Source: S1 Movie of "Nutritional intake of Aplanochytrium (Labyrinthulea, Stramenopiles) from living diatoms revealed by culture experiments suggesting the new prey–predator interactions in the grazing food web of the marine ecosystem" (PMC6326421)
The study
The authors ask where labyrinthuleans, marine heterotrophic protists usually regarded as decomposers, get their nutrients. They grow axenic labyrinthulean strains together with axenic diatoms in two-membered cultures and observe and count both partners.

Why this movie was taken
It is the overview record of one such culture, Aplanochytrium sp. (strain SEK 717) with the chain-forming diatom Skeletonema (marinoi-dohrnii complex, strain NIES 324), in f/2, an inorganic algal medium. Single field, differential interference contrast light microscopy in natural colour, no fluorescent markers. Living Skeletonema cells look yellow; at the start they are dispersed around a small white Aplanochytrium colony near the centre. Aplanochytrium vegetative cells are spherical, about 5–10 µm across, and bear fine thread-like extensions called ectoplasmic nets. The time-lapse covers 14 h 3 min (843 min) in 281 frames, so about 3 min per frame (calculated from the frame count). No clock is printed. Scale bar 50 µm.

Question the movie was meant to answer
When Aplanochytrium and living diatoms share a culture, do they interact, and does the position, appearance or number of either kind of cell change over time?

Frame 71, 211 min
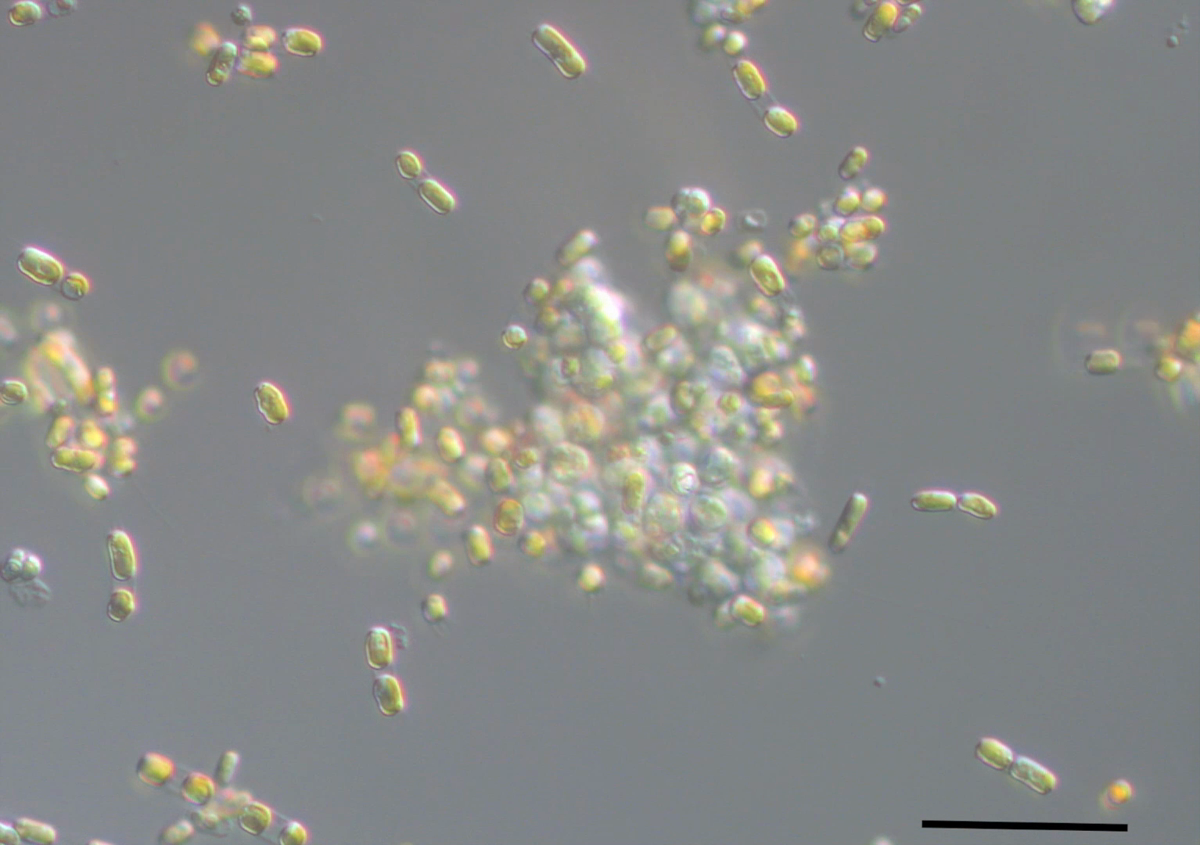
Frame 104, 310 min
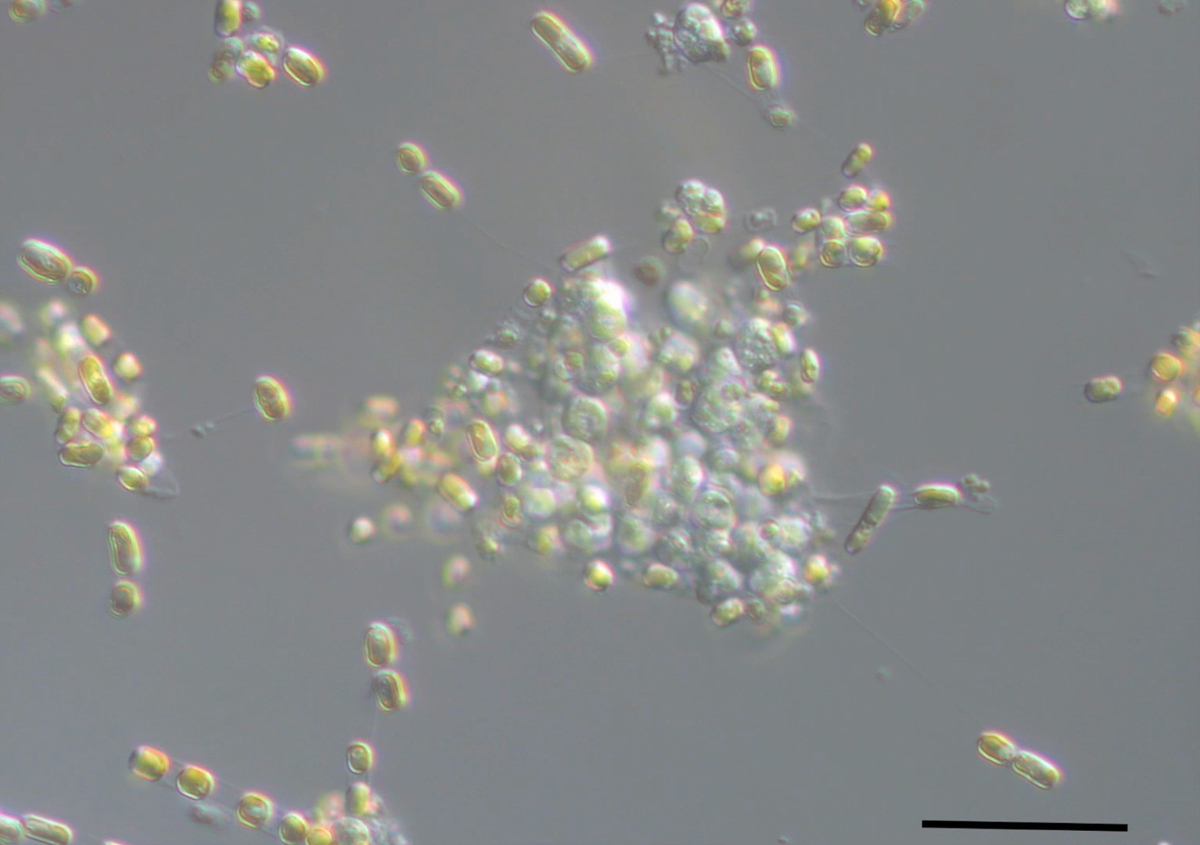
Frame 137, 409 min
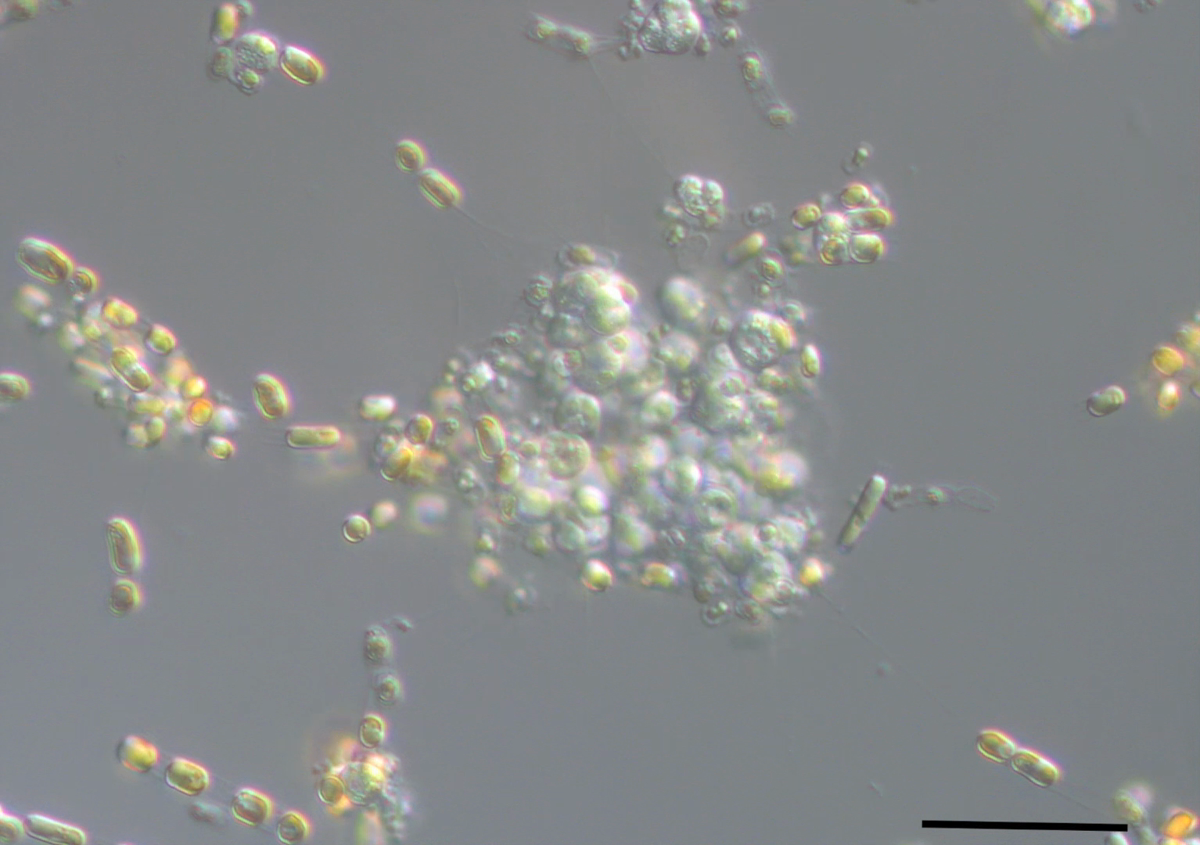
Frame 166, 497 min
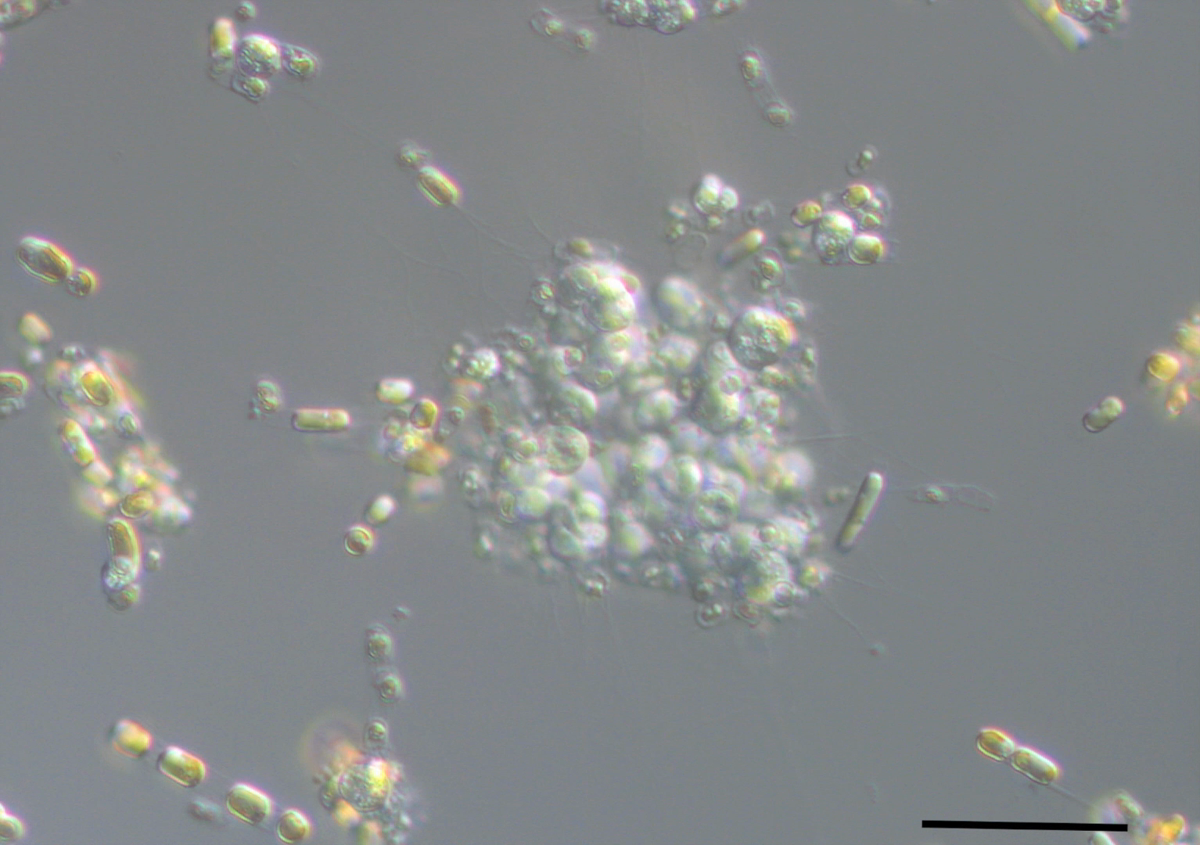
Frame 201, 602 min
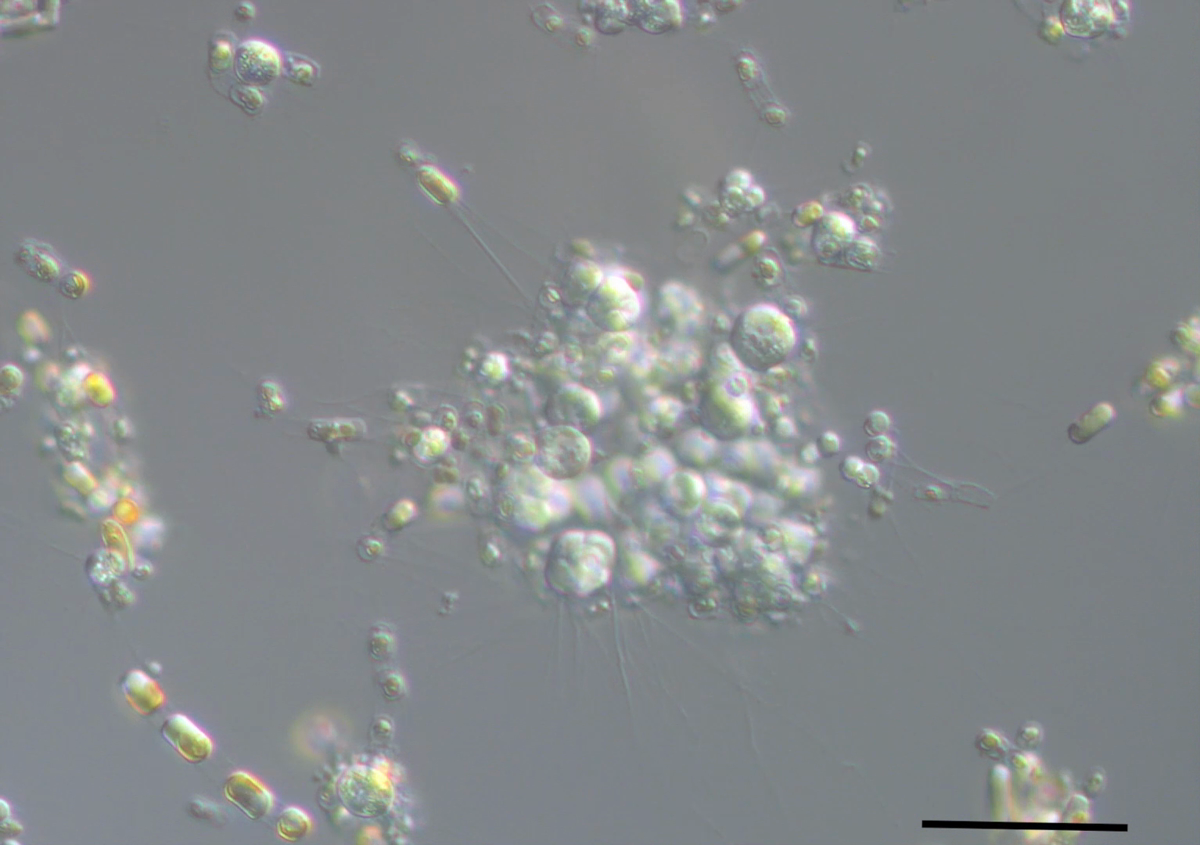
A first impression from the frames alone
Pigmented, apparently living diatoms are emptied one at a time by a protist group usually classed as decomposers. Seen: isolated yellow Skeletonema cells collapse to a transparent wall or small remnants within about 3 to 6 min, while linked neighbours stay yellow for minutes to hours. Nearly all strong yellow is gone by the end, while pale Aplanochytrium bodies enlarge and cleave. Established: f/2 supplies little organic carbon and labyrinthulids carry enzymes on nets. Inference: predation on living cells, not only use of dead ones. Transfer of contents is not seen.

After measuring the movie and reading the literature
Net-bearing protists empty living-looking diatoms one by one
Seven of seven yellow diatoms that could be traced beside a colony of net-forming protists collapsed abruptly, each at its own time; this is real, and it is the main finding of the paper the movie comes from.

What cannot be tested here comes first. The filmed chamber has no diatom-only control, no viability dye and no tracer, so the movie alone does not show that each diatom was alive at contact or that its contents entered Aplanochytrium.

What is seen is clear. In 7 of 7 Skeletonema cells that could be traced, the yellow signal falls in one step, 15 to 27 times the preceding noise, leaving 6-26% over the next ten frames. Boxes were placed on cells already seen to collapse, so this describes how they collapse, not how many do; six other boxes were unusable. The step takes about one 3 min interval, slightly faster than the reader said. In three traced pairs, chain-mates go about 15, 84 and 102 minutes apart. Steady background and asynchrony rule out bleaching and exposure.

Threads were visible before collapse at 6 of 7 cells. Against contact as the cause: one S1 cell and both S2 cells, which were out of focus, showed no clear thread, and 2 of 7 cells had already lost some yellow. 'Emptied' is also too strong, since most cells keep a remnant.

Repetition is thinner than it looks. S3 is an enlarged crop of this same recording, offset by 80 frames with correlation 0.996. S2 is independent and shows one clear cell. S5 gave me no measured step, though its published figure shows a Chaetoceros cell shrinking within 1 min.

The paper's controls favour contact feeding: filter-separated diatoms grow, Aplanochytrium alone or across a filter does not, and SEM shows a net tip entering a diatom. Those control counts used A. kerguelense, not the filmed strain; Fig 6 does include SEK 717 and shows few living diatoms with it. I put predation at about 90% for this field.

None of this is new. The source states it in its title, in its Results ('suddenly (1-3 min)'), and in Figs 1 and 3; a 2026 paper from the same group builds on it.

One detail was not found in the text read. At both cells of the right pair (2 of 7), lumps appear outside the wall at collapse and move toward the colony, one by about 20 um in about two hours, while a remnant in the same chain stays fixed. The reader wrote that transfer is not seen; movement of ejected material is seen, uptake is not. It is one chain, the lumps are unidentified, and the other five cells do not show it, so it remains a lead.

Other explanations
1. Spontaneous death (age, light, confinement) then scavenging, ~5%. For: no diatom-only control in the filmed chamber; dead cells occur in diatom-only cultures; Fig 7 and 8 controls use A. kerguelense KMPB N-BA-107, not SEK 717; no thread was visible at 2 of 2 S2 cells (defocused) and 1 of 7 S1 cells before collapse. Against: diatom-only and filter-separated cultures grow or hold; with SEK 717 living diatoms are far fewer than in single culture (Fig 6).
2. Nets select already failing cells, ~4%. For: 2 of 7 lost yellow beforehand. Against: 5 of 7 show flat or rising signal until shortly before the step. A viability dye is needed.
3. Long-range diffusible toxin, ~1%. Against: Fig 8f and 15 to 102 min between touching chain-mates. Short-range secretion at the net surface is not excluded and is close to the authors' contact-enzyme idea.
4. Imaging artefact, below 1%. Against: steps 15-27 times noise, asynchronous, steady background. The field-wide decline alone is less clean, since movement and focus contribute.

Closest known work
Nearest: PMC6326421 (the source; opened). Same movie, same sudden 1-3 min collapse, same predation reading, with filter and single-culture controls. Left over: per-cell traces and delays, and the ejected lumps that move toward the colony.
PMC13685785 (Morimoto et al. 2026, same group; opened by keyword passages only): co-cultures with Skeletonema and other algae score aggregation, contraction or fading of algal contents, then growth, plus fatty-acid change. The passages read have no per-cell timing and no moving ejected material; its supplements were not seen.
Gaertner 1979 and Raghukumar 1986: known here only through the source's account, not opened.
PMC8201943 (fungal parasites of diatoms): seen only as a search result, not opened.

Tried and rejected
S3 as a replicate: rejected, a crop of S1 (two earlier registration attempts failed). Fixed boxes on six other cells or groups: rejected. S2's second drop at frames 38-40: not used, pair moved and defocused. Thread contact in S2: looked for, not seen in 2 of 2 cells. Stage drift for the moving lumps: rejected, the retained remnant is stationary; the nearby rod moved slightly and was not a usable reference. Bleaching and duplicated frames: rejected. Net thickening was seen but not quantified; already noted in Fig 3c.

